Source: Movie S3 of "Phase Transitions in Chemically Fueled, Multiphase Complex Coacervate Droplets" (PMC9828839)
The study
The authors build a cell-free model of membraneless organelles from a short peptide and two polyanions, poly-U (pU, an RNA) and polystyrene sulfonate (pSS). A carbodiimide fuel temporarily makes the peptide more positively charged, so that it binds the polyanions; the activated peptide then hydrolyses back. They test how this reaction cycle controls phase separation.

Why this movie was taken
To capture the earliest period after fuel addition, using microfluidics that mix and trap all ingredients in a water droplet about 40 µm wide. Confocal imaging; green is Cy3-A15 hybridised to pU, red is Cy5-pSS. Conditions are probably 15 mM peptide, 5 mM of each polyanion and 50 mM fuel, pH 5.3. No cells are present. Single panel, printed clock 0.0 to 116.4 s, about 0.6 s per frame. Scale bar 5 µm.

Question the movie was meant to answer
When and where do the two labelled polyanions collect after fuel is added, and how are they arranged relative to each other?

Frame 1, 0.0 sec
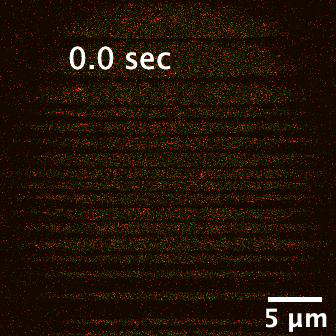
This is a cell-free model of a membraneless organelle: a short peptide and two polyanions, the RNA poly-U and polystyrene sulfonate (pSS), enclosed in a water droplet. The resting peptide carries too little positive charge to hold the polyanions together strongly. Carbodiimide fuel converts it to a more cationic form that can bridge many chains at once, so peptide and polyanion should separate from solution as a complex coacervate. Water hydrolyses the activated peptide back, so the condensed state lasts only while activation keeps pace.

The two polyanions share one limited pool of activated peptide. The experiment asks which collects first, and whether they mix in one phase or sort into separate ones. My guess is that pSS, with its strongly acidic sulfonates and aromatic rings, binds the peptide more tightly.

At clock zero both polyanions still appear dissolved. The Cy3-A15 probe on pU and Cy5-pSS give a weak, grainy, overlapping signal throughout the rounded droplet, and neither forms a convincing focus. Probably too little activated peptide has accumulated to condense them, although clusters below the resolution limit could be hidden in the noise. The horizontal bands are probably droplet movement or intermittent signal during line scanning, not layered phases.

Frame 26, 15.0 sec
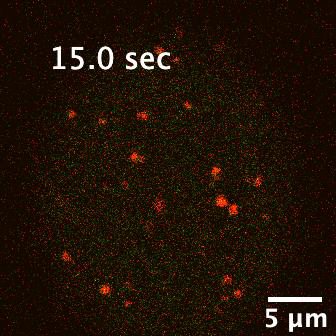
The pSS condenses first, almost at once. A few Cy5-pSS foci are clear by 1.2 s and about twenty are scattered through the water droplet by 3 s, while the Cy3 probe on pU stays diffuse. This supports the earlier guess that pSS has the stronger claim on the peptide: the first activated molecules, still scarce, are probably enough to neutralise and bridge pSS but not pU. Resting peptide might also contribute to pSS binding.

From about 6 s, as the brightest foci reach roughly 1 µm, Cy3 starts to rise slowly inside them, and by 15 s its excess there is about a fifth of the Cy5 excess on the display scale. Some pU is therefore joining pSS-rich condensates rather than forming its own. Rising activated peptide probably leaves spare positive charge there for RNA to bind. Most pU still appears dissolved, and no separate pU domain is resolved at this size.

The foci wander and pass through the focal plane, so growth by fusion is plausible but not shown; the touching pair at 15 s remains two bodies.

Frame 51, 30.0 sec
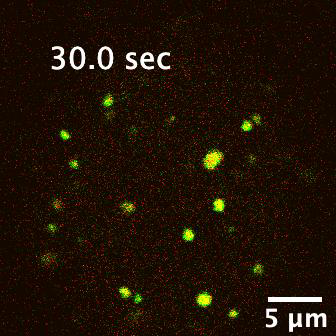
The RNA now condenses in earnest. The slow Cy3 uptake seen at 15 s steepens from about 17 s, many pSS foci carry both labels by 19.8 s, and from 22.8 s pU is strong in most of them. Its diffuse signal through the water droplet falls by about two-thirds between 15 and 30 s, so dissolved pU is being drawn into condensate. Activated peptide has probably accumulated beyond what pSS can bind, leaving enough to bridge RNA.

Small Cy3-weighted foci also appear from 19.8 s. Nearly all still hold detectable Cy5, and small and large bodies gain Cy3 at a similar average pace, so RNA nucleating without a pSS seed is possible but not shown.

The bodies are also joining. At 27.0 s a small Cy3-weighted focus lies against a pSS-weighted body, and by 27.6 s one elongated body with both labels has replaced them, probably by liquid fusion. By 30 s there are fewer, larger bodies, the biggest nearly 2 µm. Several look pU-rich at the edge around a mixed centre, perhaps early sorting of the polyanions, though saturated Cy3 beside weaker Cy5 could exaggerate this.

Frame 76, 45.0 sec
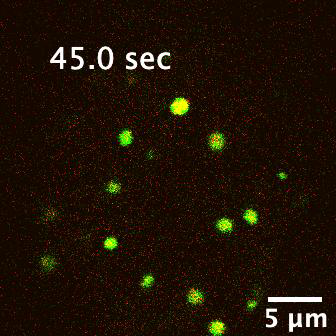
The condensates are coarsening by fusion: the same material is being gathered into fewer, rounder bodies. Near the lower part of the field, a body and its touching neighbour at 31.8 s are one body at 32.4 s. Farther left, a small Cy3-weighted body beside a larger one at 34.8 s becomes part of an elongated body at 35.4 s, which is round by 36.0 s. At 39.6 s a small body touches one of the largest and is gone by 40.2 s, probably absorbed. The rounding within about a second fits a liquid under surface tension. Roughly twenty bodies at 30 s become about fifteen by 45 s, and the typical bright one widens from about 1.1 to 1.4 µm, although bodies leaving the focal plane also lower the count.

Little diffuse pU is left to recruit, and nearly every clear body now carries both polyanions. Several look more Cy3-weighted than at 30 s, but brightness varies with focus and Cy5 is weakening slightly, so this does not show that more RNA is entering.

The pU-rich edge I raised at 30 s remains unproven. One body at 45 s has a Cy5-richer centre with Cy3 around it, but in others the pU excess lies to one side or the labels overlap evenly. The two labels stay centred on each other within about 0.1 µm on average, so motion between channels is an unlikely cause.

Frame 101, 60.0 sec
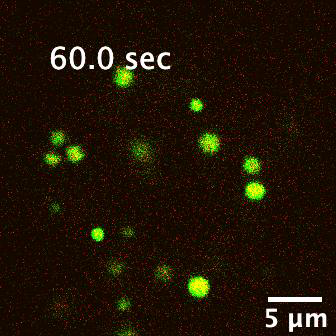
The condensates are maturing by fusion, while recruitment of pU looks nearly finished. The clearest merger is near the bottom of the field. Two sharp bodies, each nearly 1.5 µm wide, lie side by side at 48.6 s, touch at 49.2 s and form one elongated body by 49.8 s. This blurs briefly and is round and nearly 2 µm wide by 52.2 to 52.8 s, close to the parents' combined volume. Both polyanions are present before and after, so the two liquids combine without visible loss.

The solution between bodies stays dark in both channels and none visibly dissolves, so activation probably still outpaces hydrolysis. About fifteen to seventeen bodies remain in view and drift through focus changes that count. Three lie close together on the left at 60 s but have not yet made contact.

Several sharply focused bodies now show a Cy3 fringe around a mixed centre, more evenly than before. Even in bodies where Cy3 is not saturated, Cy5 falls off faster toward the edge, its ratio to Cy3 dropping by about a third on average. This favours a modestly pU-richer outer zone, although display settings could add to it. No separate pSS core is resolved.

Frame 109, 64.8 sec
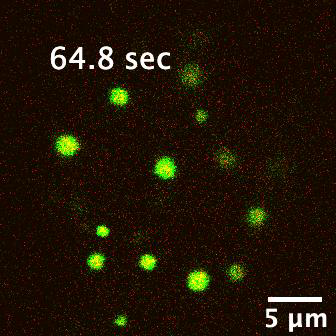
The condensates are fusing as liquids, and again the partners can be followed. The three neighbours distinct at 60 s became one: two had joined into an elongated body by 61.8 s, the third was touching by 62.4 s, and a single slightly oval body at 63.0 s was nearly round by 64.2 s. Surface tension therefore reshapes these micrometre-sized bodies within about a second of contact, so the peptide-polyanion contacts must break and reform quickly. Growth by fusion is also reported for other fuel-driven coacervate droplets trapped in microfluidic water droplets (PMC9400878). The product, about 2.2 µm wide, roughly matches the three parents' combined volume, so fusion alone could account for its growth. Its single mixed centre, with Cy3-labelled pU toward the edge, suggests that both polyanions rearranged inside too.

Other bodies mainly drift through focus, and none visibly dissolves.

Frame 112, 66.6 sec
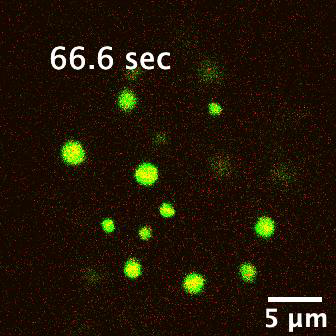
The condensates neither fuse nor dissolve visibly in this interval. They are being carried through the solution, and the optical section catches a changing subset. Two bodies of about 1.2 to 1.4 µm appear below the large central one. Each begins as a faint haze at 65.4 s and sharpens by 66.6 s with both polyanions present, so they are probably existing condensates rising or sinking into focus rather than new nuclei, which should start small. Another body dims at 66.0 s and recovers by 66.6 s, so fading alone is not evidence of fuel running out.

Neighbours move about 0.5 to 1.7 µm in different directions. This suits Brownian motion in a watery medium, perhaps with gentle internal flow, and would supply the collisions needed for fusion.

The pU-rich fringe persists. At 66.0 s the central body's Cy5 leans toward one edge, but its centre lies less than 0.1 µm from that of Cy3, so this is probably grain in the weak Cy5 signal rather than a real one-sided arrangement. A complete pU shell remains unproven.

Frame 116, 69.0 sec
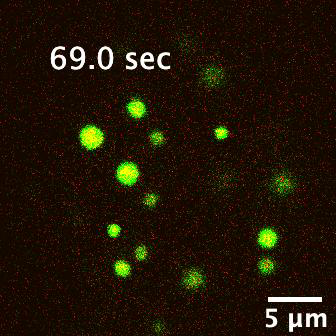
The condensates keep diffusing and approaching one another, but no merger or clear dissolution is visible. The most telling encounter is between two bodies of about 1.3 and 1.5 µm below the central one: their edges seem to meet at 68.4 s, yet they are separate by 69.0 s, the smaller dimmer. Since the earlier trio fused within about a second of touching, these two probably passed at different depths, or were held apart briefly by a thin film of solution or by like surface charge. The two largest bodies have closed from about 7 to 4.7 µm apart, making a later collision possible but not certain.

The body just below the central one turned faint within 0.6 s and a larger one below dimmed more gradually, while others kept their size and both labels. Such selective fading fits drift out of focus better than fuel exhaustion.

The pU-rich fringe persists but is thicker on one side at times, so it still does not establish a complete shell.

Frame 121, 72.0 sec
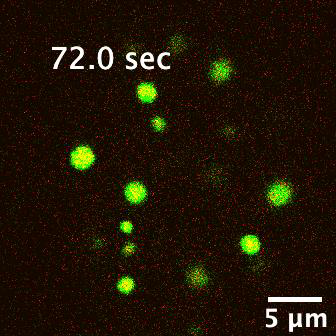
The condensates probably gained one more merger here, but it is less secure than the trio's fusion. A smaller body, already dim, drew up to the large central one by 70.2 s and overlapped its edge as haze at 70.8 s. By 71.4 s it was gone and the central body was elongated, then nearly round at 72.0 s, as in rapid liquid relaxation. The small partner would widen the product by too little to measure, so it may instead have slipped out of focus. A small body nearby warns of this: it vanished beside its neighbour at 71.4 s, then reappeared separately at 72.0 s.

The two largest bodies have moved from about 4.7 to 5.9 µm apart, so their earlier approach was probably just random drift.

A hazy body of about 2.2 µm came into focus while a smaller one faded, which again suggests depth changes rather than dissolution. Both polyanions remain together, with pU still unevenly enriched at the edges.

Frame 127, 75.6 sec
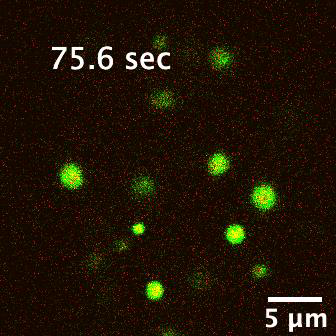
The condensates are still coarsening by fusion, and another merger can be followed. Two bodies of about 1.9 and 1.4 µm, both carrying pU and pSS, come together at 73.2 s, join into one elongated body by 74.4 s and are still pear-shaped at 75.0 s. By 75.6 s the product has drifted into haze as a single, slightly wide body, so its rounding is not seen. Surface tension is probably pulling it round, at a rate compatible with the earlier trio.

Contact in projection again proves nothing by itself: a faint neighbour overlaps a small sharp body from 73.2 s, shifts around it and stands apart by 75.6 s, probably having passed at another depth.

Focus changes also explain the other gains and losses, since a roughly 2 µm condensate sharpens from haze while another fades. The fading one becomes mostly Cy3, as weak Cy5 drops into noise first. Defocus alone can therefore mimic pU enrichment, which weakens the case for a pU-rich shell.

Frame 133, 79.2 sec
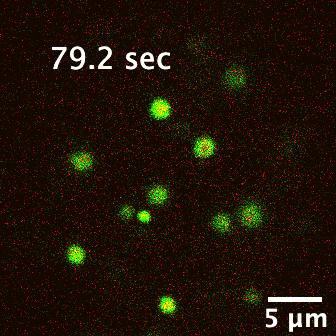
The condensates are mostly diffusing now, with no new fusion or lasting dissolution. The pair that joined at 74.4 s probably finished relaxing: its wide, hazy product flickers in and out of focus and returns by 79.2 s as one round body about 2 µm across, close to the 2.1 µm expected from its parents' combined volume. Its rounding happened out of view, but this supports a liquid that conserves its material.

Depth changes explain most brightness swings. The large right-hand body fades almost to background by 78.0 s, then partly recovers at 78.6 s, so it had not dissolved. Its Cy5 is nearly lost while dim and reappears as it brightens, again showing how defocus can imitate pU enrichment. Two hazy bodies to its left sharpen with both polyanions.

The large body and its neighbour close from about 4.4 to 2.9 µm without merging, and three smaller condensates gather but remain distinct. Collisions therefore probably limit coarsening, since fusion itself is fast.

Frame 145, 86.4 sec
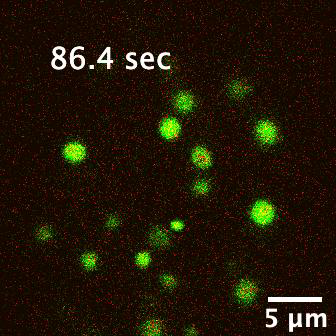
The condensates keep drifting together and apart, and contact in view does not always become fusion. In the small trio left of centre, two bodies about 1 µm wide sit edge to edge and similarly sharp at 82.8 s, loosen at 83.4 s, and meet again at 84.0 s with one dimmer. By 84.6 s they are more than 2 µm apart. Their similar focus at 82.8 s makes a depth difference less convincing for that moment; a film of solution or like surface charge may have kept them apart, although a small vertical offset would also do. My 79.2 s claim that collisions alone limit coarsening is therefore not secure.

One fusion is possible at lower right: a small body nears a hazy one of about 2 µm, overlaps it at 85.2 s, and only one body remains by 86.4 s. The partner may simply have lost focus.

More condensates are in view, but several sharpened from large hazes, so drift into focus explains this better than nucleation. The large right-hand body, now about 2.3 µm and sharp, shows pU and pSS mixed through most of its width with only a thin Cy3 fringe. Neither polyanion is visibly being released, so the activated peptide probably still holds both.

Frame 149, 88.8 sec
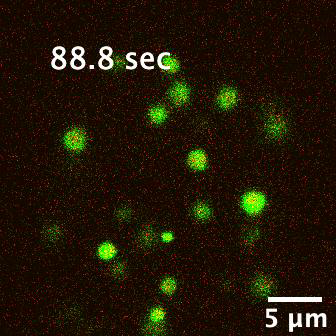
The condensates keep mixing through the solution without a clear fusion, while activated peptide still appears to hold both polyanions. The large right-hand body stays near 2.3 µm with pU and pSS overlapping through its interior. This argues against measurable growth or shrinkage over 2.4 s, though not against ongoing peptide turnover.

The possible lower-right merger I raised at 86.4 s now looks doubtful, because a faint small body stands beside the hazy one at 87.0 s, so the partner had probably just lost focus. Near the centre, a roughly 1 µm body overlaps a dim neighbour at 88.2 s but is separate again by 88.8 s, consistent with passing at another depth. A bright body near the bottom overlaps a larger hazy one at 88.8 s, and its outcome is unresolved.

Two mid-field condensates drift from about 2.8 to 4.8 µm apart, and their brightness rises and falls independently. Because some sharpen as others fade, changes in depth explain this better than fuel-driven dissolution or new nucleation.

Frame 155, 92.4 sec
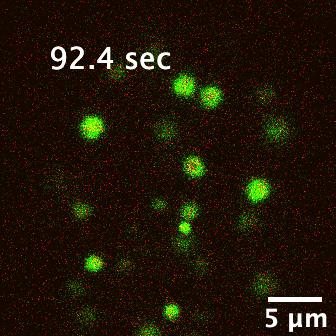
The condensates remain a population of diffusing droplets, with activated peptide probably still holding pU and pSS together. No fusion is completed. The pair near the bottom that overlapped at 88.8 s stays in near contact until about 90.6 s, then separates to about 2.9 µm, so it probably overlapped only in projection. Near the top, two sharp bodies of roughly 2.1 µm approach from 4.5 to 2.7 µm apart, irregularly as random motion would predict, leaving a narrow gap.

Fading still looks like depth change: the far-left body dims at 91.2 s and recovers by 91.8 s, while one near the top spreads into haze by 92.4 s without visibly releasing label around it.

The central body keeps a Cy5-speckled interior inside a Cy3 fringe even as it dims at 91.8 s. My 75.6 s explanation that weak Cy5 is lost first therefore does not fit every case, and a modest pU-rich edge remains possible, though unproven in such noise.

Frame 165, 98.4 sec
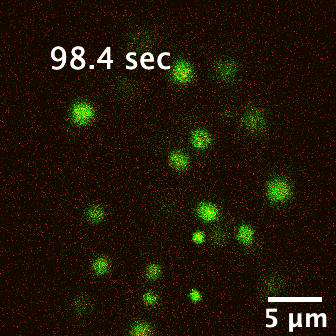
The condensates can meet without fusing, at least as seen in one optical plane. The top pair, each about 2 µm wide, closes until its edges meet at 93.0 s, with centres about 2.1 µm apart. The lower body's rim is softer than its partner's then, so the two probably met at slightly different depths. By 93.6 to 94.2 s both look sharp again, but their centres are about 2.4 µm apart, leaving a gap of nearly half a micrometre. One then dims and they stand about 4 µm apart by 98.4 s. A thin film of solution or like surface charge could also have kept them apart, but a near miss explains the encounter without a barrier.

Focus explains another encounter too. The central body fades almost to haze at 95.4 s as its upper neighbour becomes bright. They overlap by 97.2 s at unequal sharpness, then part to about 2.8 µm.

The large right-hand body dims but does not shrink, while a 2 µm body near the centre sharpens from haze. These opposite changes show no general dissolution, so activated peptide probably still holds pU and pSS together. Their mixed interiors persist, with only thin, uneven Cy3 fringes.

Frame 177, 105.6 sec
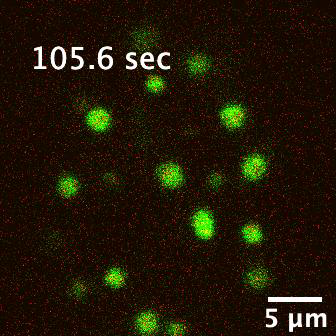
The condensates are coarsening by fusion again. The central pair that parted at 98.4 s, each about 1.9 µm wide, touched at 99.0 s and became one hazy, elongated body by 99.6 s. It returned to sharp focus by 103.8 to 104.4 s as a round body of about 2.4 µm, matching the parents' combined volume. This is a convincing merger, although much of its relaxation was blurred.

Just below, a small sharp body and a softer one touch at 99.0 s, overlap at 99.6 s and are a single body about 1.5 µm wide by 100.2 s. That product then nears the body above it. Their edges stay 0.8 to 1.2 µm apart from 101.4 to 102.6 s, meet only at about 104 s, and by 105.0 s the pair is one elongated body, about 2.1 by 2.9 µm and still rounding at 105.6 s. Fusion therefore follows within about a second of real contact, and the wait before it is mostly the time needed to meet. A small body near the bottom probably merged with a larger one by 103.2 s, but the field edge limits that reading.

The products keep both Cy3-pU and Cy5-pSS mixed through their interiors. Their liquid behaviour and persistence suggest that activated peptide still bridges both polyanions, with no visible dissolution.

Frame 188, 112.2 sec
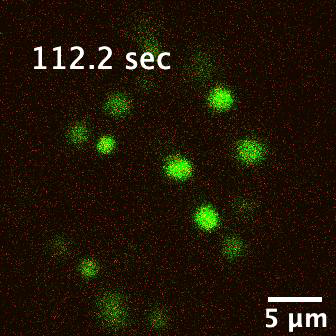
The condensates are still coarsening by fusion, and two more mergers run to completion. The elongated body at 105.6 s is only slightly oval by 106.8 s and nearly round by 108.0 s. Just above it, a sharp body about 1.4 µm wide touches the central condensate at 106.8 s, has joined it by 107.4 to 108.0 s and is largely absorbed by 111.0 s. On the right, bodies of roughly 2.2 and 1.7 µm touch at 108.0 s, form one elongated body by 109.2 s and are close to round by 111.0 s.

Surface tension thus reshapes these liquids within roughly 1 to 3 s, somewhat longer than the trio's relaxation, perhaps because viscous rounding slows as droplets enlarge. The products, about 2.3 to 2.6 µm, fit conserved volume, so neither net uptake nor loss of polyanion is needed. Cy3-pU and Cy5-pSS stay mixed inside them.

The upper-right body dims until 111.0 s and is bright again at 112.2 s, showing depth change rather than dissolution as the fuel reaction proceeds.

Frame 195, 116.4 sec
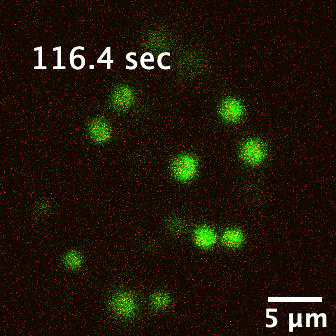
The condensates are still coarsening by fusion as the record ends. Far left, a sharp body and a dimmer one draw together by 112.8 s and are still distinguishable at 114.0 s. By 115.2 s a single hazy, slightly elongated body replaces them, and at 116.4 s it is round and about 2.2 µm wide. That is near their combined volume, so fusion is likely, although joining was not seen in sharp focus. A faint small body beside the upper-left condensate overlaps it at 115.8 s and is lost by 116.4 s, so it may have merged or left focus.

Two lower bodies keep their centres 2.5 to 3.1 µm apart from 114.0 s. With widths under 2 µm they have not touched, so they say nothing about resistance to fusion.

Over the movie, pSS condensed within about a second and pU followed mainly between 17 and 24 s, mostly into the same bodies. Since about 30 s, Cy5 in sharp bodies has faded to about a third while Cy3 fell little. The surrounding Cy5 fell too instead of rising, so bleaching is more likely than pSS release. Both labels remain mixed, with no separate core or complete shell resolved. No dissolution appears, so activated peptide probably still bridges both polyanions.

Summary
Carbodiimide fuel makes the peptide more cationic, so it can bridge polyanions into liquid condensates until hydrolysis reverses the activation. At 0 s pU and pSS both appear dissolved. By 1.2 s Cy5-pSS is collecting in foci, about twenty by 3 s, while Cy3-labelled pU stays diffuse, probably because scarce activated peptide binds pSS first. Cy3 rises slowly in these foci from about 6 s and steeply from about 17 s, and is strong in most by 22.8 s. Diffuse pU falls by about two-thirds between 15 and 30 s. By 45 s nearly every clear body holds both polyanions.

The condensates then coarsen by fusion, as reported for other fuel-driven coacervates in microfluidic droplets (PMC9400878). Mergers can be followed at about 32, 35, 49, 61–63 and 73–75 s, and repeatedly at 99–109 s. Rounding usually takes 1–3 s. The larger bodies grow from about 2 µm at 60 s to 2.3–2.6 µm late on, as volume-conserving fusion predicts. Most fading of single bodies reflects drift through focus. No dissolution is seen by 116.4 s, so the movie does not show the cycle's reversal.

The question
The movie answers this partly. Timing is clear: pSS collects first, by 1.2 s, and pU follows mainly between 17 and 24 s after a slow start. Location is also clear: foci form throughout the water droplet, and pU enters mostly existing pSS foci, shown best at 15, 19.8 and 22.8 s. Arrangement is less certain. From 45 s both labels overlap through most bodies, often with a thin Cy3 fringe. Averaged over bodies with little Cy3 saturation, the Cy5-to-Cy3 ratio falls by about a third from centre to edge, and the labels stay centred on each other within about 0.1 µm. This favours a modestly pU-richer outer zone and argues against motion between channels, though display settings could contribute. No separate pSS core or complete shell is resolved. Companion recordings from the same paper, whose conditions I could not confirm, do show a pSS-rich core inside a pU-rich shell minutes after fuel, so fuller sorting may develop later.

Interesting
1. Condensates become more Cy3-weighted. Cy5 in sharp bodies falls to about a third between 30 s and the end, while Cy3 falls little. The surrounding solution loses Cy5 too, so release of pSS is unlikely, and companion recordings show bright Cy5-pSS minutes later. Bleaching is the likeliest cause, though quenching or dilution by other components remains possible. The shift is certain, its cause is not. Swapping dyes and varying laser exposure would separate these.

2. Fusion usually follows within about a second of true contact, yet two encounters ended in separation after edges met (82.8 and 93.0 s). Surface charge is thought to affect condensates' stability against coalescence (PMC11053090), so a barrier is conceivable. Confidence is low, because a small depth offset would look the same, and most other close pairs kept a visible gap. Fast three-dimensional imaging at different salt levels, with surface-charge measurements, would test it.

3. Small Cy3-weighted foci from 19.8 s raise the possibility that RNA nucleates without a pSS seed. Confidence is low, since nearly all of them contain detectable Cy5. Repeating without pSS, and at several pSS concentrations, would show whether pU condenses alone and when.

